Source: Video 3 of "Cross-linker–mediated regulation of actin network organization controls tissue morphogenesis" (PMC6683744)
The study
The authors film early Drosophila embryos during cellularization, when plasma membrane grows inward between the nuclei at the embryo surface to make separate cells. They test how actin cross-linking proteins affect the actomyosin network at the leading (basal) edge of the ingrowing membrane, using mutants, protein knockdown and light-activated myosin.

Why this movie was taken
It shows an embryo lacking the gene bnk, for comparison with a control and with knockdowns of two actin cross-linkers, Cheerio and Fimbrin. Grayscale is Sqh::mCherry, a myosin-II marker. Upper panel: top view of the basal network; the dark holes are the basal openings of individual cells. Lower panel: sagittal section, apical surface at the top. The bracket at top left gives the ingression depth of the furrow in µm. Confocal, one frame about every 1.2 min; the printed clock runs from 0 to 38 min. Scale bars 20 µm. The legend and file number say bnk mutant, but the main text cites the video numbers in a different order, so a Cheerio knockdown cannot be fully excluded.

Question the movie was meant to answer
How are the basal myosin network and the openings within it arranged, and do their shape and size change as the furrow ingresses in this embryo?

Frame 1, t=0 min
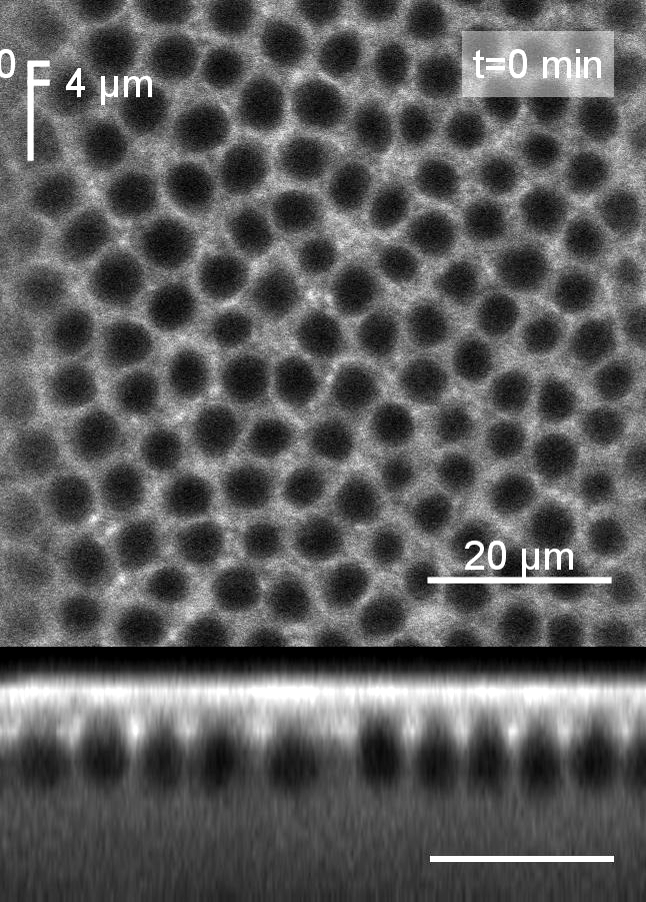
The Drosophila embryo here is still a syncytium starting to divide itself into cells: plasma membrane folds inward between the surface nuclei, and actin and myosin-II collect at each furrow's leading edge. In normal embryos this basal edge links into a roughly hexagonal network under tension. It later resolves into separate rings, which constrict to narrow the base of each cell. Cross-linkers set how filaments are bundled and how motor force becomes contraction. From other work, loss of Bottleneck (Bnk) removes the polygonal stage and lets rings constrict too early [PMC8081525], sometimes squeezing nuclei. The study's side-by-side video shows this same embryo labelled bnk−/−, so the experiment asks whether its openings round and close ahead of schedule.

At present the furrows are only about 4 µm deep. In the sagittal section, Sqh::mCherry marks a strong apical layer and small foci between the tops of neighbouring nuclei, most likely the furrow tips. The nuclei exclude myosin and appear as dark ovals. En face, myosin is diffuse between rounded gaps about 4.2 µm across (about 5.1 µm in the control video at this depth), with only scattered brighter spots and no sharp polygonal edges or discrete rings. Since the tips lie at the level of the nuclear tops, these gaps probably follow nuclear outlines, so their roundness is not yet evidence of constriction.

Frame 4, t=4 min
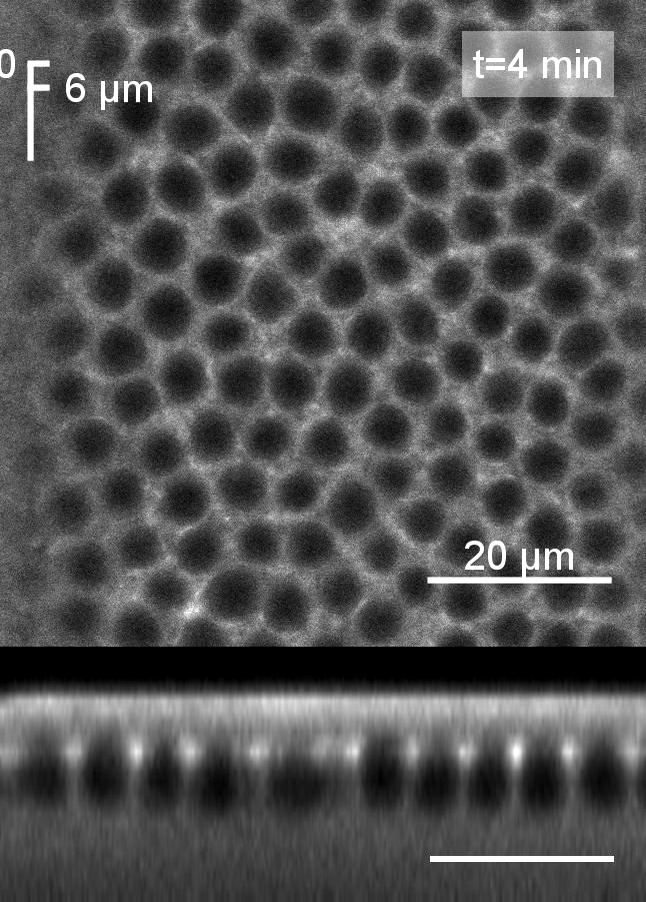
The embryo is now gathering its myosin-II at the furrow tips as they begin to move inward. Sqh::mCherry in the apical layer falls by about a quarter, most of it within the first 3 min. Meanwhile the blurred foci between nuclei sharpen into compact spots, separated from that layer by weaker signal and now lying beside the upper parts of the nuclei. This supports the earlier reading that they are furrow tips. In normal embryos, early myosin reaches the tips by cortical flow from the apical surface [PMC4958320]; that probably happens here too, but the movie does not show the flow itself, and bleaching could account for some of the apical loss. The printed depth rises from 4 to 6 µm, but the whole apical surface also sinks by more than 1 µm in the section, so true ingression is probably smaller, consistent with the early slow phase known from other embryos.

En face, the openings keep their size, about 4.2 µm, and their round shape, and the myosin between them stays diffuse, without sharp polygonal edges or separate rings. Recruitment to the tips has therefore not yet produced visible constriction, and nuclear outlines still probably set the openings' shape.

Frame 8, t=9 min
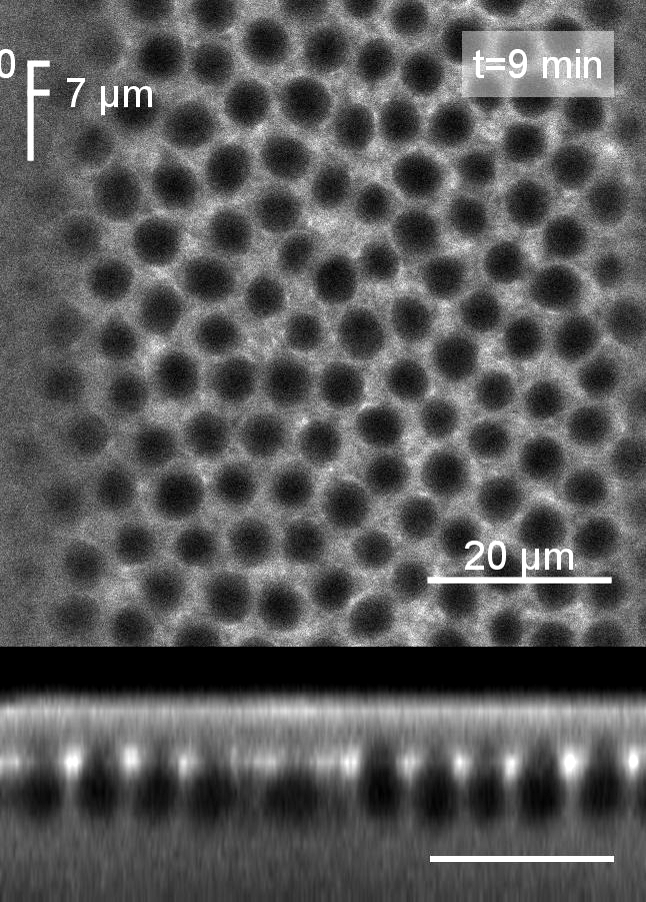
The furrow tips are still loading myosin-II while barely advancing: Sqh::mCherry foci between the nuclei become larger and brighter from about 8 min, whereas the printed depth reaches 7 µm by 5 min and then holds there. Myosin recruitment is therefore outpacing ingression, consistent with the slow phase.

En face, the openings show no lasting change: they appear slightly wider at 5 to 6 min, about 4.4 µm, and return to about 4.2 µm by 9 min, as at 4 min. The myosin between them broadens into a grainy meshwork with neither straight, taut edges nor clearly separate rings. A control embryo at 6 to 7 µm has wider openings, about 5.6 µm, outlined by thin bright edges, so this network is already disorganised although it has not visibly begun to constrict. The nuclei and the apical surface also shift slightly basally in the sagittal section, so a small change in where the plane cuts each nucleus could explain the brief fluctuation in size.

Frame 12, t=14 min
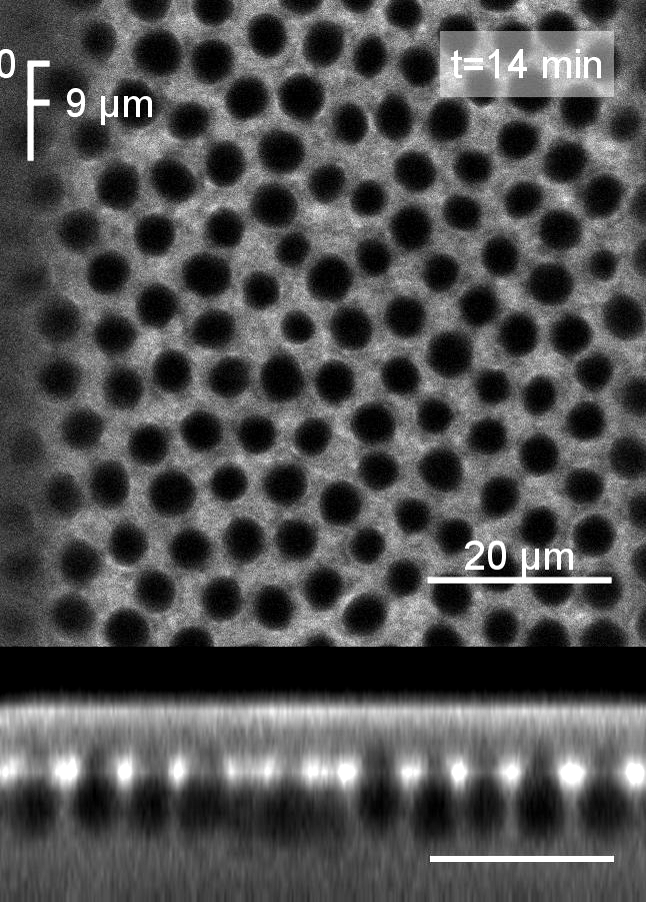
The embryo keeps concentrating myosin-II at its furrow tips while the membrane creeps inward, still in the slow phase: the printed depth rises only from 7 to 9 µm, but the Sqh::mCherry foci between nuclei become markedly brighter and wider.

En face, that myosin forms a broad, increasingly even sheet around rounded openings, whose interiors darken and whose borders sharpen as the tips settle beside the nuclei. Most openings keep their size, about 4.1 µm, and only one or two already small ones narrow clearly. So the large rise in myosin has not yet narrowed most cell bases. A few openings have a faint bright rim, but neither straight polygonal edges nor a network of separate rings has appeared. Round openings without a taut polygonal stage fit loss of Bnk; at about this depth a control embryo still has openings of about 5.5 µm with thin, bright borders.

The tips still lie beside the upper nuclei, however, so the dark openings probably contain nuclei, and their outlines may still set the shape. Several nuclei taper at the level of the foci, which could be early squeezing or simply their natural apical narrowing.

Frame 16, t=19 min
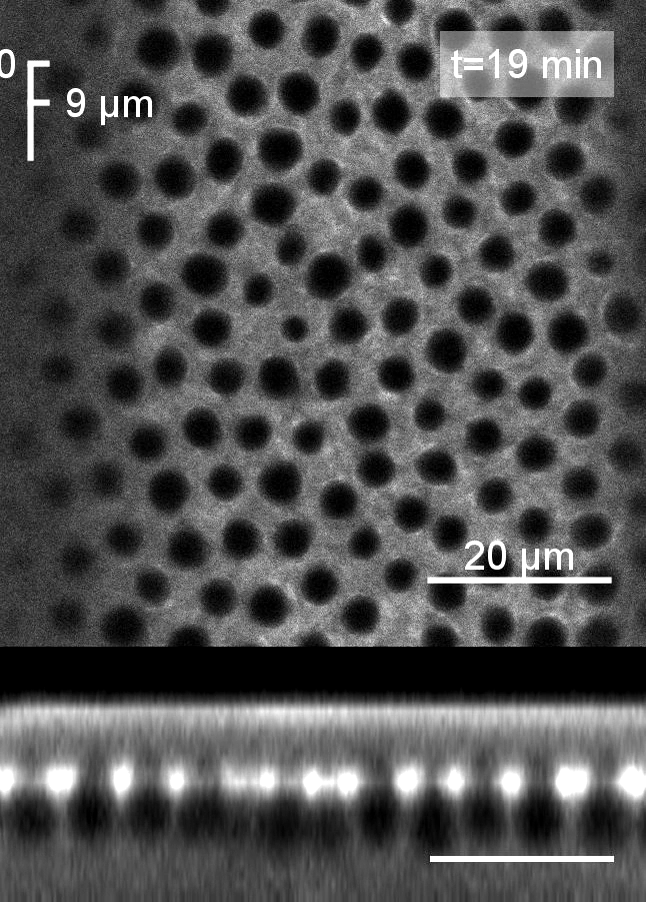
The embryo now begins to narrow its basal openings, with almost no ingression: the printed depth stays at 9 µm and the tips sink by roughly a micron or less, while their Sqh::mCherry foci grow fuller. Their brightness has reached the top of the display range, so further myosin gain cannot be judged from it, and myosin level alone does not measure tension.

En face, nearly every opening narrows, by about 10% in diameter (from about 4.1 to 3.8 µm), and stays round. The fall is similar in large and small openings, although the smallest one closes faster. This nearly uniform response suggests that the whole network has started to contract together, as expected if loss of Bnk leaves it poorly restrained. A control embryo at the same depth has hardly narrowed. Myosin remains a continuous sheet between the openings, with faint rims but no separate rings.

The nuclei also move slightly basally, with most of their bodies now below the tips and weaker dark necks reaching up between them. Contraction may be pinching or pushing them down, but nuclei moving on their own would also leave narrower profiles in this plane. Shrinkage near the embryo's curved edge is less reliable because that region is leaving focus.

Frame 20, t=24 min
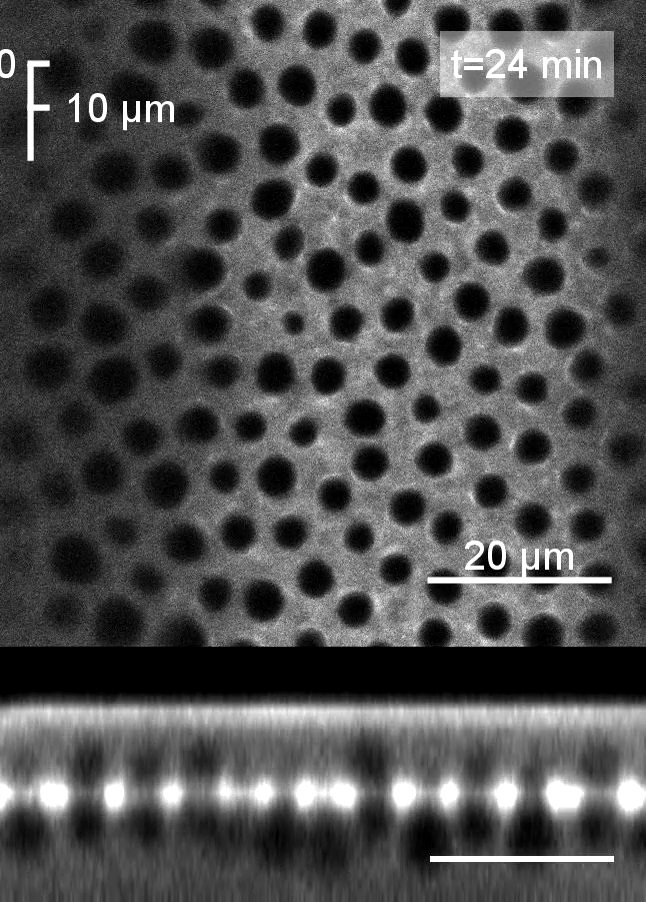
The embryo now appears to be squeezing its nuclei at the furrow tips. In the sagittal section, myosin-free lobes emerge above the Sqh::mCherry foci, faintly at first and clearly after 22 min, while larger ones remain below, so several nuclei look waisted at the myosin level. Toward one side of the top view, profiles become wide and dim; if the plane there now lies apical to the tips, it is cutting these upper lobes.

Lobes on both sides of the tips are not abnormal in themselves, because furrows in the control embryo also pass nuclei that reach above and below them at 7 to 12 µm. There, however, the openings stay about 5.5 µm wide, whereas here they are about 3.7 µm, narrower than the nuclear lobes seem to be. That favours contraction pinching the nuclei over simple sinking of nuclei with tapered tops, though myosin-poor cytoplasm could contribute to the upper lobes.

At the tip level, openings in the centre narrow only slightly and stay round and unequal, perhaps because the trapped nuclei resist closure. Myosin still forms a continuous sheet with faint partial rims. The printed depth reaches 10 µm by 20 min and holds, but the tips themselves sink by about 1.4 µm over the interval, so ingression is slow yet starting to quicken.

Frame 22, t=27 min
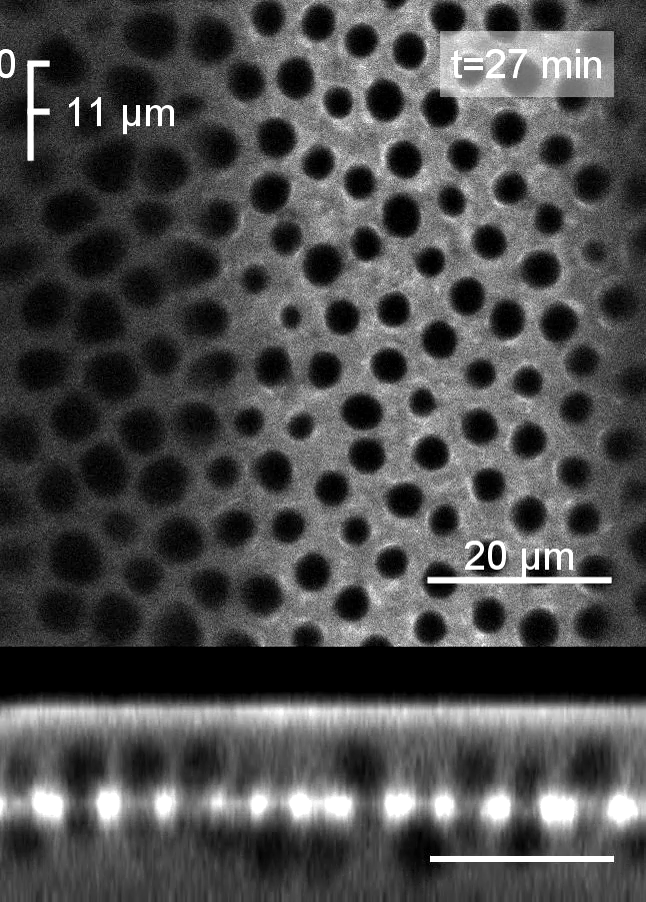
The embryo is now redistributing its pinched nuclei across the myosin layer, as the furrow tips drop by a little more than 1 µm (printed depth 10 to 11 µm by 25 min). Above the tips the Sqh::mCherry-free lobes grow broader and darker, while several of the lobes below them shrink or fade. Nuclear contents are therefore probably passing apically through the constrictions as the tips advance over them. Not every nucleus follows: a few lobes in the middle of the section stay large below the tips and lie deeper than before, as if those nuclei were being pushed down ahead of the furrow. A small sideways drift of the embryo could also change which part of each nucleus the section cuts.

Toward one side of the top view, dim profiles widen to about 5 µm and crowd together, as expected if that plane cuts the enlarging upper lobes. They should not be read as basal openings relaxing.

At tip level, central openings stay round, unequal and constant in size at about 3.7 µm, clearly narrower than those profiles. Closure has paused despite abundant myosin, fitting resistance from trapped nuclei, though a balance of pull between neighbouring openings could do the same. Myosin remains a continuous sheet with partial rims.

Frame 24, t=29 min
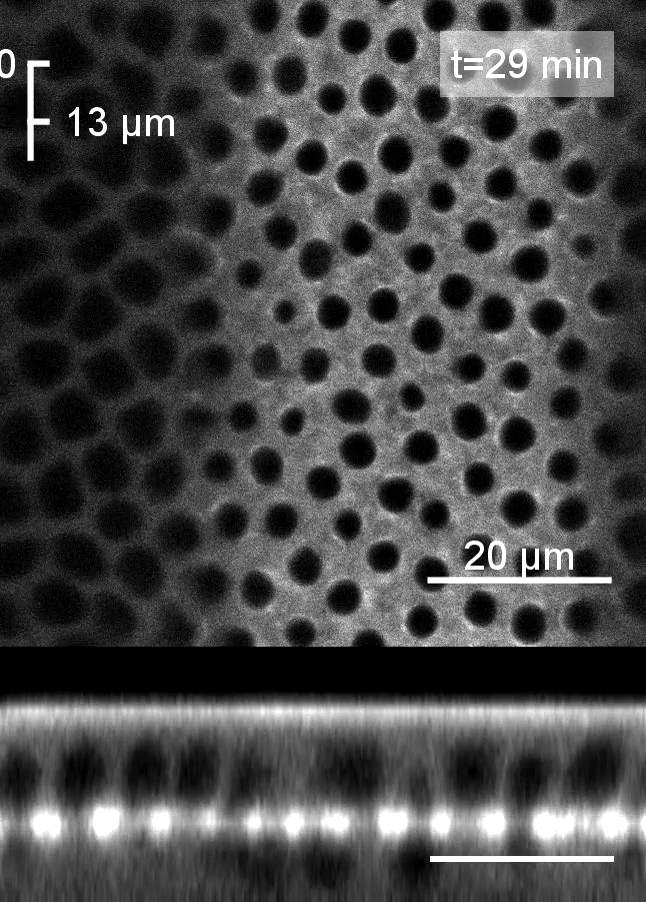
The embryo's furrows are now speeding up and passing over the squeezed nuclei. The printed depth goes from 11 to 13 µm in about 2 min, roughly 0.8 µm per min. That is faster than in the preceding few minutes and several times faster than during the creep up to 22 min, which probably marks the turn toward the fast phase. In the sagittal section, the Sqh::mCherry-free lobes above the tips become larger and rounder while several of those below shrink or fade, supporting apical passage of nuclear contents. The few large lower lobes that remain sink further, so some nuclei still lie ahead of the furrow.

En face, a few openings turn from black to grey and narrow slightly. Their nuclei have probably slipped out of the myosin plane, letting cytoplasm containing Sqh::mCherry fill the gap, which fits the idea that nuclei had been propping the openings open. Most others stay dark, round and nearly constant, within a continuous myosin sheet.

Toward one side, the widened profiles pack into polygons with thin borders. These are probably nuclear lobes crowded together above the tips, so they are not evidence of a late polygonal basal network.

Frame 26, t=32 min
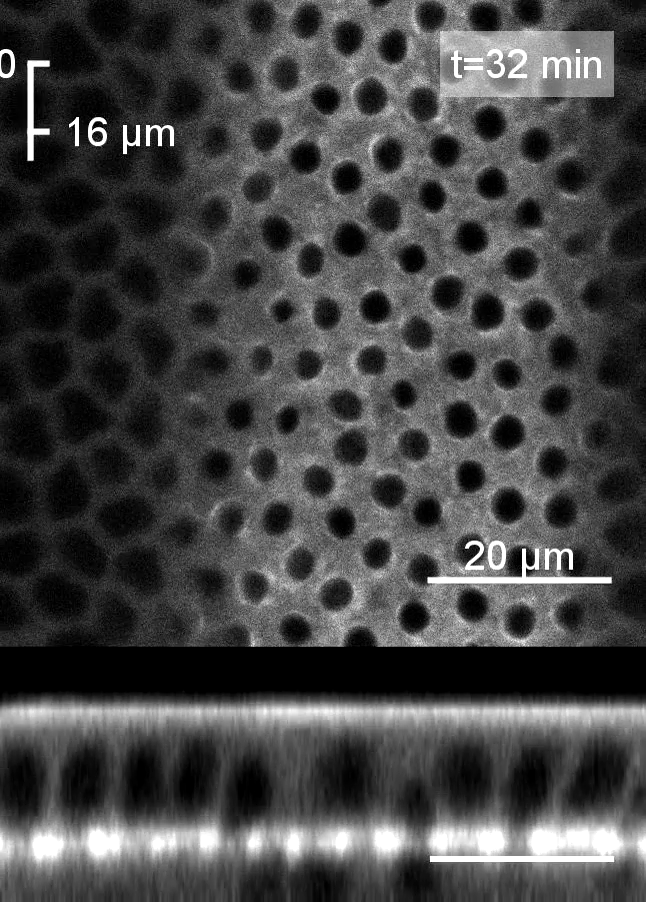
The embryo's furrows are now advancing quickly, from 13 to 16 µm in about 2.5 min, or roughly 1 µm per min, which supports the turn to the fast phase. As the Sqh::mCherry tips sink, the myosin-free lobes above them lengthen into tall ovals. Most nuclei in this section therefore now lie largely apical to the myosin layer, as if the advancing furrows were releasing them. A few dark bodies persist below, now about 20 µm deep, having sunk with the tips; these nuclei are probably still trapped and driven basally by the furrow.

En face, many more openings turn from black to grey, probably as nuclei leave the plane and cytoplasm fills in. Closure resumes only weakly, by about 6% in diameter to 3.3 µm, so trapped nuclei cannot be the whole reason it paused; membrane supply or balanced pull between neighbours may also limit it, or contraction may lag behind nuclear exit.

Several grey openings gain brighter rims, often crescents, while the sheet between them dims somewhat. Myosin may be starting to gather into individual rings, though a tilted plane could produce one-sided rims and bleaching some of the dimming.

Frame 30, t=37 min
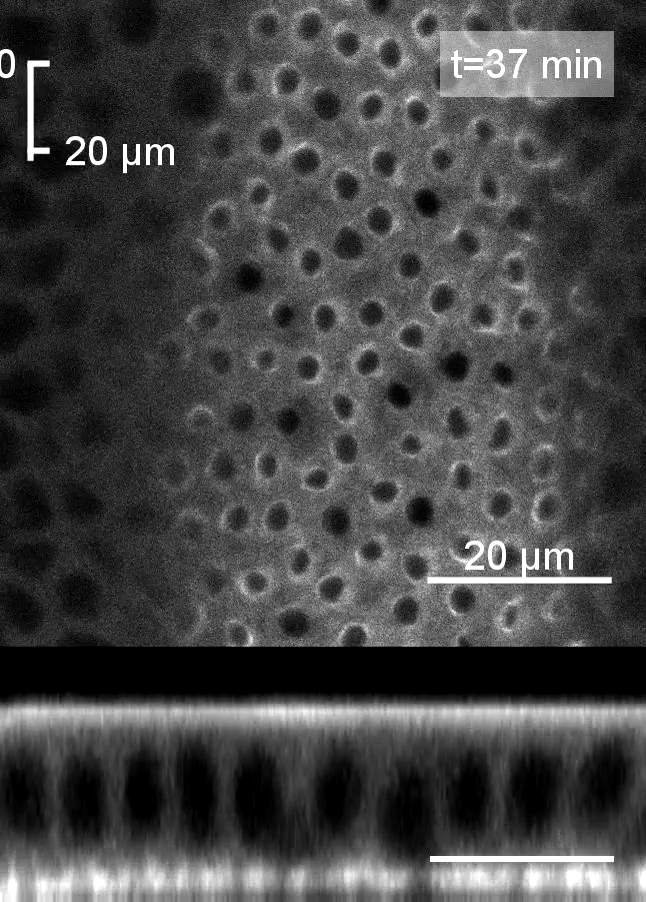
The embryo is now closing the bases of its cells as myosin-II gathers into rings. The printed depth goes from 16 to 20 µm at a nearly steady 0.8 µm per min, so the fast phase continues. En face, most openings have turned grey and narrow strongly, from about 3.3 to 2.3 or 2.4 µm across, which halves their area; this is the fastest closure so far. Some become oval, and those near the curved edge shrink almost to slits, where plane tilt may contribute. Many crescents have become nearly complete Sqh::mCherry rims, even centrally, which weakens the tilt explanation.

The few openings that stay black remain near 3 µm and lack bright rims, although they were no larger than the others at 33 min. They probably still hold nuclei, while their emptied neighbours contract. This supports the idea that nuclei propped openings open and that closure lags behind their exit. In the sagittal section, most nuclei are now tall ovals lying apical to the tips.

Myosin between rings dims but persists, so the rings are not fully separate. The tip foci also dim; myosin loss, bleaching or greater imaging depth could explain this.

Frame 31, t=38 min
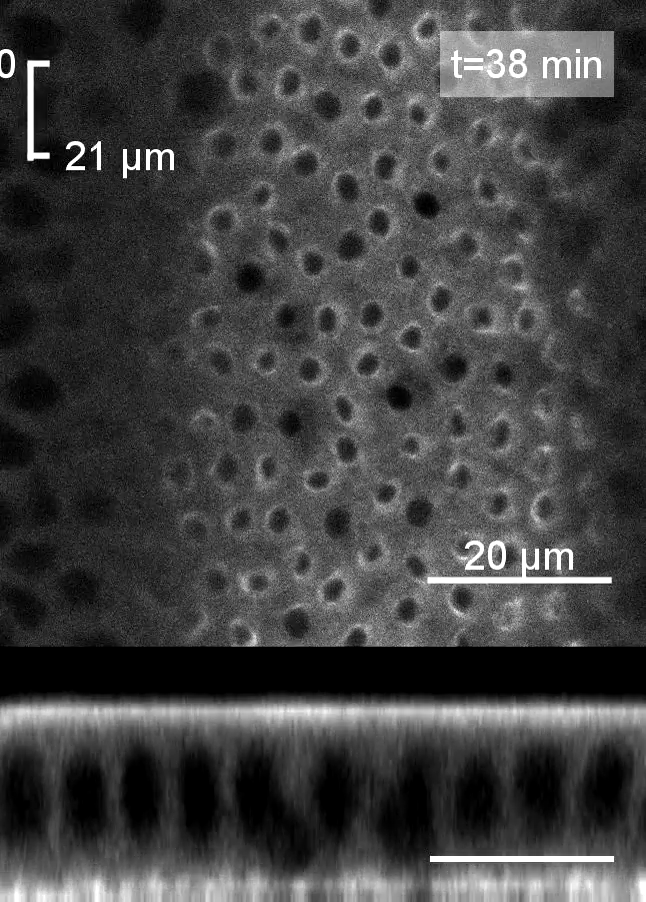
The embryo is still constricting its cell bases while its last trapped nuclei leave the myosin plane one by one, as the furrows advance from 20 to 21 µm. One large black opening turns grey within this minute, so its nucleus has probably just cleared, yet the opening hardly narrows and gains no bright rim. This supports the view that ring assembly and closure lag behind nuclear exit. A few others stay black, and in the sagittal section one myosin-free body now slants down almost to the tips, as expected of a nucleus not yet freed, although slight drift of the section could have revealed it.

Most rimmed openings narrow again, by roughly a tenth to about 2.1 µm, the same pace as in the preceding minutes, and some near the curved edge fill in, where focus is poor. Over the whole movie, the openings were rounded without a taut polygonal stage. They held at about 4.2 µm for 14 min, narrowed to 3.7 µm by 24 min, paused, then shrank steadily as nuclei cleared. A control embryo at 20 µm still has openings of about 4.3 µm, so closure here is premature for its depth. With the nuclear squeezing, this fits loss of Bnk. Closure remains incomplete.

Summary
The embryo divides its surface into cells by pushing membrane between nuclei, while myosin-II at the furrow tips pulls on actin to narrow each cell's base. Over the first 4 min, Sqh::mCherry fell apically and sharpened into foci at the tips. From 4 to 24 min the foci strengthened while depth rose only from 6 to 10 µm. En face, myosin formed a continuous sheet around rounded openings. These kept their size until 14 min, then narrowed almost in step.

By 24 min several nuclei looked waisted at the myosin level. Furrows in the control also pass nuclei lying on both sides of them, but through much wider openings, so the narrow waist suggests squeezing. From about 27 min most upper lobes grew as the lower ones faded, while a few nuclei were carried down ahead of the tips. Ingression accelerated, reaching 16 µm at 32 min and 21 µm at 38 min. As nuclei apparently cleared the plane, openings turned grey, gained myosin rims and constricted faster. The study's side-by-side video shows this same embryo labelled bnk−/−, and loss of Bnk, which from other work restrains early constriction, would explain this sequence.

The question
The basal myosin forms a sheet perforated by separate, rounded, unequal openings, without a taut polygonal stage at any depth (14 and 24 min). Openings average about 4.2 µm across from 0 to 14 min, narrow to 3.7 µm by 24 min, pause to about 29 min, then shrink to 3.3 µm at 32 min and about 2.1 µm at 38 min, some becoming oval as rims form.

Roundness therefore persists for most of ingression, while size falls in two steps. In the control video, openings are about 5.5 µm at 9 µm depth, 4.8 µm at 16 µm and 4.3 µm at 20 µm, against about 4, 3.3 and 2.4 µm here, so constriction is premature for its depth in this pair of embryos. The earliest frames are ambiguous because nuclei fill the openings, and curvature moves the edges out of plane. One embryo of each kind cannot prove that Bnk loss is the cause.

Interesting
1. Nuclei may prop openings open. At 37 min the few black openings, probably still occupied, are about 3 µm wide and lack rims, whereas grey ones are about 2.3 µm with bright rims; both kinds were alike at 33 min. Moderately sure of the association, not of cause. Test: label nuclei, measure each opening before and after exit, and displace nuclei or alter their stiffness.

2. Most squeezed nuclei appear to pass apically through the myosin layer (24 to 32 min), while a few are driven down with the tips, to about 20 µm. Which way a nucleus goes may depend on how much of it lay below the furrow when contraction began, or microtubule motors might pull it. Fairly sure of the shifts, unsure of the force. Test: image nuclear envelope and membrane in 3D, then inhibit myosin acutely or perturb microtubules.

3. First constriction is nearly synchronous: from 14 to 19 min almost every opening narrows by about 10%, whatever its starting size, although one small opening closes much further (3.3 to 2.2 µm by 24 min). A shared trigger, or tension spread through the continuous sheet, could explain this. Moderate confidence. Test: compare recoil after laser cuts in the sheet and at a rim, before and after 14 min, in this embryo and the control.

